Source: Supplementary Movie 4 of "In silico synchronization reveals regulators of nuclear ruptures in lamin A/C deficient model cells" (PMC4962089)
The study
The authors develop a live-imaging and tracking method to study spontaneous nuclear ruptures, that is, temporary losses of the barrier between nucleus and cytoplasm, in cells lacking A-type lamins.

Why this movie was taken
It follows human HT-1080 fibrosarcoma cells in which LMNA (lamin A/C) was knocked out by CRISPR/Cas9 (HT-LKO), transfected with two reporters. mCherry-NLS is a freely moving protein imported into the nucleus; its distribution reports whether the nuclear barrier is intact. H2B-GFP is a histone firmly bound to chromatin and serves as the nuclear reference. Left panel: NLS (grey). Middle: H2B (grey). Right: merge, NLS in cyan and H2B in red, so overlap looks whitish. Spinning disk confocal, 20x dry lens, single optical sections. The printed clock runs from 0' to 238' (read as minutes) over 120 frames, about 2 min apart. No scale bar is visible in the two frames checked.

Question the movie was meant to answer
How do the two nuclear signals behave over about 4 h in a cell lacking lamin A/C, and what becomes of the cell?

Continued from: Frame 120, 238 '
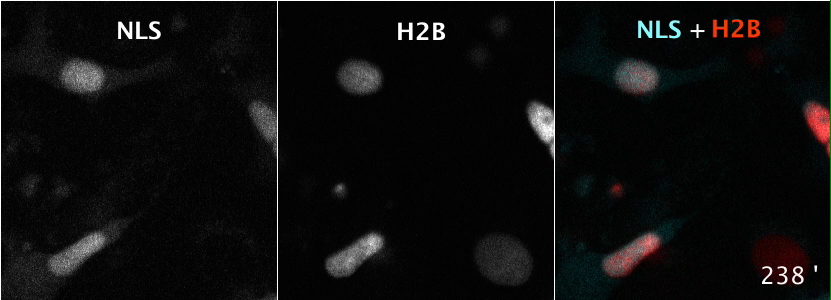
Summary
Nuclear import concentrates mCherry-NLS over chromatin only while the envelope is sealed; H2B-GFP stays bound to chromatin and marks where the nucleus is. This lamin A/C-null nucleus changes shape repeatedly but holds its barrier until 60', with NLS about seven times the cytoplasmic level. A shoulder sharpens to a point, and by 62-64' NLS spills until only about 1.5-fold enrichment is left, while H2B stays in an uncondensed nucleus. Enrichment is lowest at 70-72', edges up by 80' and climbs clearly from 82', so the tear has probably resealed or narrowed. It reaches only about 2.3-fold by 92-94'. H2B then coarsens and NLS disperses again from about 96': the cell rounds by 106', forms a metaphase-like plate by 116-120', enters anaphase at 134' and cleaves by 142'. One daughter visibly regains nuclear NLS by 162-170', the other by about 180'. Both spread and crawl apart, their connection thinning to a faint filament by 220-232'. Their soft nuclei stretch and partly recoil without a detectable spill up to 238'.

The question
The movie answers this clearly for this one cell. Its two signals separate twice. At 60-66' NLS disperses while H2B keeps an interphase nucleus, and NLS partly returns by 82-94': a spontaneous rupture that was at least partly reversed. From 96' NLS disperses again, but H2B then condenses, aligns (116-132') and divides (134-142'), so this is most likely programmed envelope breakdown. Mitosis cuts recovery short, so full repair is not shown. In the companion movie of a lamin-deficient mouse fibroblast, NLS takes about three hours to regain its former level after a similar fall. The cell survives its rupture, divides, and leaves two daughters with strongly NLS-enriched nuclei at 238'. The movie answers only partly how ruptures arise: one section at 2-minute intervals shows neither the tear nor the force, could miss small leaks, and has no lamin-positive control.

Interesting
First, the cell enters mitosis soon after its rupture, with clear re-import lasting only about 12 minutes. Rupture therefore need not block division, though DNA damage or mislocalised cell-cycle regulators could affect its timing. I am confident of the sequence, not of any causal link. Tracking many ruptured and unruptured cells with cell-cycle and 53BP1 reporters would test this.

Second, similar nuclear corners at 28-30' and 50' do not leak, whereas the point at 60' precedes rupture. Overall shape may matter less than local gaps in the B-type lamina, which thins at sharply curved sites in other cancer cells [PMC8928808]. Confidence is moderate to low. Imaging lamin B1, cGAS and actin in three dimensions, with actomyosin inhibition and LMNA rescue, could locate the tear and its cause.

Third, one neighbour shows condensed chromatin in an NLS-filled body whenever its chromatin is in view from about 32' to 168', over two hours, whereas the followed cell takes about 35 minutes from barrier loss to anaphase. This suggests a stalled or faulty mitosis, or death. Confidence that it is abnormal is moderate, and about the cause low, as its chromatin leaves view repeatedly. Wider-field imaging with tubulin, kinetochore and caspase reporters would distinguish these.

